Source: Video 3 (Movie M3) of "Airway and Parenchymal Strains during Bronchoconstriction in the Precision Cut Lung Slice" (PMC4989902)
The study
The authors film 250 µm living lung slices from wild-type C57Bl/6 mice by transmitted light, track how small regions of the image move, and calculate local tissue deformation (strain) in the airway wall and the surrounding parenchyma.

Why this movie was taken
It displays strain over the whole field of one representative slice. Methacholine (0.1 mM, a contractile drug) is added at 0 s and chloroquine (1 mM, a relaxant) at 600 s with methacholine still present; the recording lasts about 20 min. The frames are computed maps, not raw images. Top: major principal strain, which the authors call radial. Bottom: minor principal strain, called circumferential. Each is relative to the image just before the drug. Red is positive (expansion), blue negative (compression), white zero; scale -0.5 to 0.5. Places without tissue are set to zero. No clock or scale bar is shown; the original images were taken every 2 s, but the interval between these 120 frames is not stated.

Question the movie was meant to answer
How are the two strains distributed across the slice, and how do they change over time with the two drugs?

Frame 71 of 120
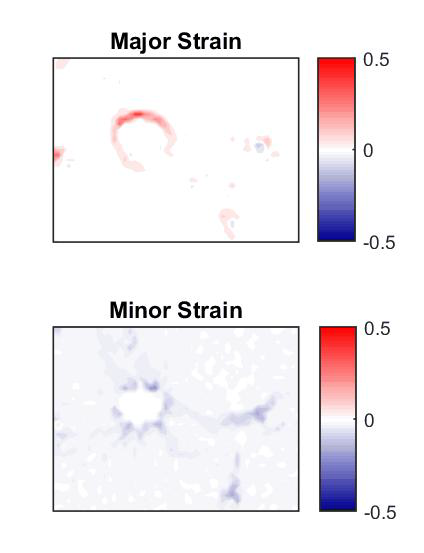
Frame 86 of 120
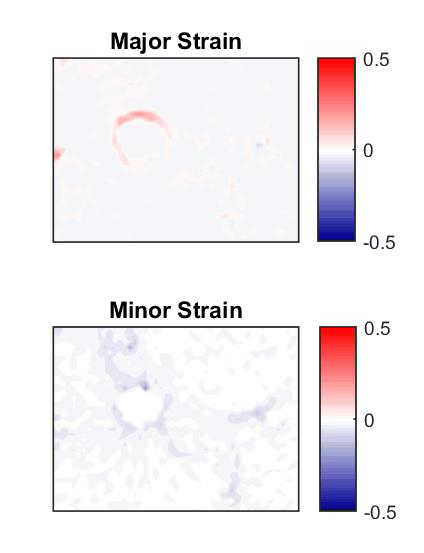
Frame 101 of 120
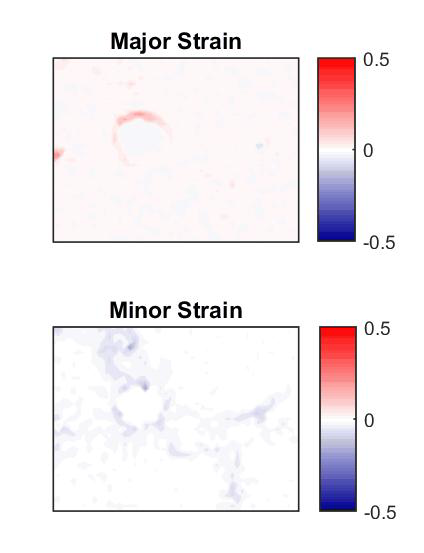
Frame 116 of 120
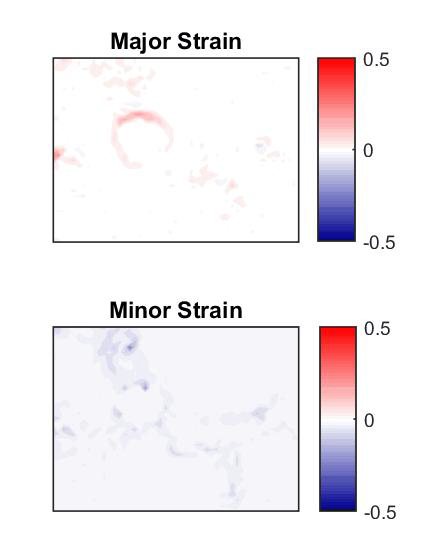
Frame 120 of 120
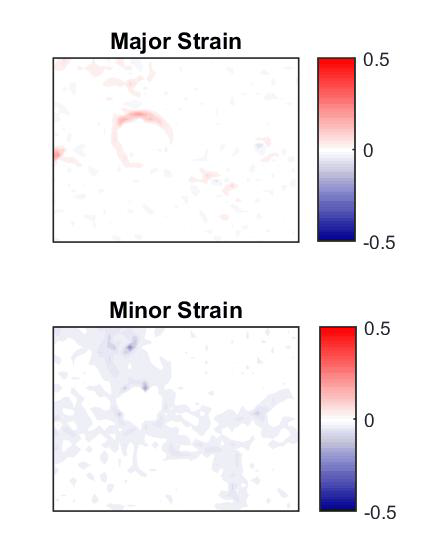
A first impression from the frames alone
After relaxation, residual strain concentrates at three cuffed vessels as well as the airway. Seen: as airway strain fades, three other sites keep or gain strain. A spot of shortening above the airway deepens from about frame 71 to the end. The left-edge stretch stays strong. A thin J-shaped arc of shortening below-right of the airway stands out from about frame 86 and at frame 116 is as visible as the lower airway wall, with faint stretch islands beside it. Bright-field placement in the notes puts the first two in or at cuffed vessels and the islands along the dark branching vessel; the arc's link to that vessel is inferred from position. Inference: loose perivascular cuffs may slip and not slide back, storing the slice's mechanical hysteresis. Vascular muscle responding to a drug, or poor tracking in featureless cuffs, could also do this. The notes treat the sites separately and do not mention the arc.

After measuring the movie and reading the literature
One lung vessel narrows again as airway relaxes
In one mouse lung slice, one of three blood vessels beside an airway slowly lost about 2.6% of its area after a relaxant drug had reopened the airway; a second may have done so, the third did not, and the cause is untested.

What could not be tested comes first. There is one slice, no no-drug, methacholine-only or chloroquine-alone movie, and no bootstrap interval, so the cause of anything below is open.

When the airway is contracted with methacholine and then relaxed with chloroquine, most tissue strain disappears. The first reader saw strain left at three cuffed vessels and suggested that loose cuffs had slipped and not slid back. Leftover strain is there, but the three sites differ.

At the upper vessel, shortening fades with the airway and then returns: minor strain -0.104 at peak, -0.047 at frame 72, -0.091 at frame 119, with alveolar tissue near zero. Separate optical flow deepens too, but less, -0.045 to -0.065. Wall landmarks give vessel area 0.984 at frame 70 and 0.958 at the end; none of 113 alveolar patches, which overlap, lost more than 0.010. That is one vessel of three. The left vessel, cut by the frame, is mixed: landmarks fall from 0.986 to 0.971, but optical flow barely changes. The large branching vessel shows no late change.

The arc is real in the map but flat near -0.03; it stands out because stronger strain fades. The left-edge stretch lies on the image border in bright agarose, is absent at peak, declines late and is 0.02-0.04 with another tracker. It is probably a border artefact.

Cuff slip is a poor account of the upper vessel: most of the lost width is inside the vessel, and tissue on both flanks lengthens by about a pixel as it narrows. The cuff outline shrinks too, and its area was not separated from the vessel's. Slow muscle tone is an inference. Passive shrinkage and slow tilt remain: vessel area and focus step when chloroquine is added, and the vessel darkens late, though sharpness is steady from frame 70.

The paper reports residual strain beside the agarose cuffs and compression within collapsed vessels, and warns that these patterns may not be physiological. I found no vessel calibre or growing strain there; Figures 2, 3, 6, S1 and S2 were read as captions only. Another bitter compound contracts porcine pulmonary arteries while relaxing airways, but chloroquine relaxed pre-contracted arteries in the same study, so chloroquine is a doubtful cause.

What is left as new is modest: in one slice, one vessel moves away from its starting size by about 2.6% in area while the airway stays open. Strain left late in such a map should not automatically be read as stored airway strain.

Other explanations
1. Cuff slip storing hysteresis (first reader). For: agarose-filled, weakly tethered cuffs; cuff outline area of the upper vessel also fell (0.988 to 0.972). Against: strain grows rather than persists; most of the width loss is inside the vessel; the vessel with the largest cuff shows no late change. Annulus area was not computed. 0.12 for the growing part; may contribute to static residue.
2. Ordinary incomplete recovery (airway ends near 91%). For: arc, foci and airway wall flat or decaying. Against: cannot by itself make the upper vessel move away from baseline. 0.8 for the arc.
3. Tracking or border artefact. For the left edge: on the border in bright agarose, 0.011 at peak, 0.105 in M3 against 0.017-0.040 in my flow. 0.75. Against for the upper vessel: landmark correlations at least 0.92, three methods agree. 0.05.
4. Slow out-of-plane motion or tilt. For: focus step at chloroquine addition and a late fall in vessel brightness. Against: vessel sharpness steady from f70 to f120 (7.65, 7.42, 7.53, 7.41), alveoli flat. 0.2; not excluded with one focal plane.
5. Passive shrinkage of vessel or agarose (osmotic, temperature). No test available. 0.25.
6. Squeezing by the reopening airway. Against: adjacent flanks lengthen. 0.08.

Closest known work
Nearest opened: PMC4989902 (source). Same slice, residual strain beside cuffs and compression in vessel centres. Left as new: the upper vessel's strain and area move away from baseline after relaxation.
PMC4207743 (opened, passages): dextromethorphan contracts porcine pulmonary artery rings over 15-20 min while relaxing airway rings. Differs in drug, species, preparation; chloroquine there relaxed pre-contracted arteries by 30-35% and it cites the same in human arteries, against a chloroquine cause.
PMC3995634 (opened by word search; no match for arter, vessel, vascular): chloroquine relaxing methacholine-contracted mouse airways in slices.
PMC3246495, PMC1524949 (search openings only, not opened): pulmonary vessels change calibre in slices under other stimuli, so vessel tone in slices is a known kind of event. PMC5209351 (search opening only): mechanics of elastase-treated mouse slices.

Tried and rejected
- Frame-by-frame visibility in M3: rejected, contour levels vary.
- One common behaviour at three cuffs: rejected, 1 clear, 1 mixed, 1 without late change.
- Left vessel as a second firm case: withdrawn; landmarks and M3 say yes, optical flow shows almost nothing.
- Left-edge stretch as tissue deformation: not reproduced at similar size.
- Arc as growing strain: rejected, flat.
- A check returned nothing; repeated lighter as a check. The bootstrap and annulus area could not run because calls ran out, so there is no confidence interval on the -0.026 and cuff slip is judged from widths only.
- M1 is compressed with arrows painted on; arrow pixels were filled. Distances vary within about 0.3% in frames 1-7, and the same tracker picks up the visible peak deformation.

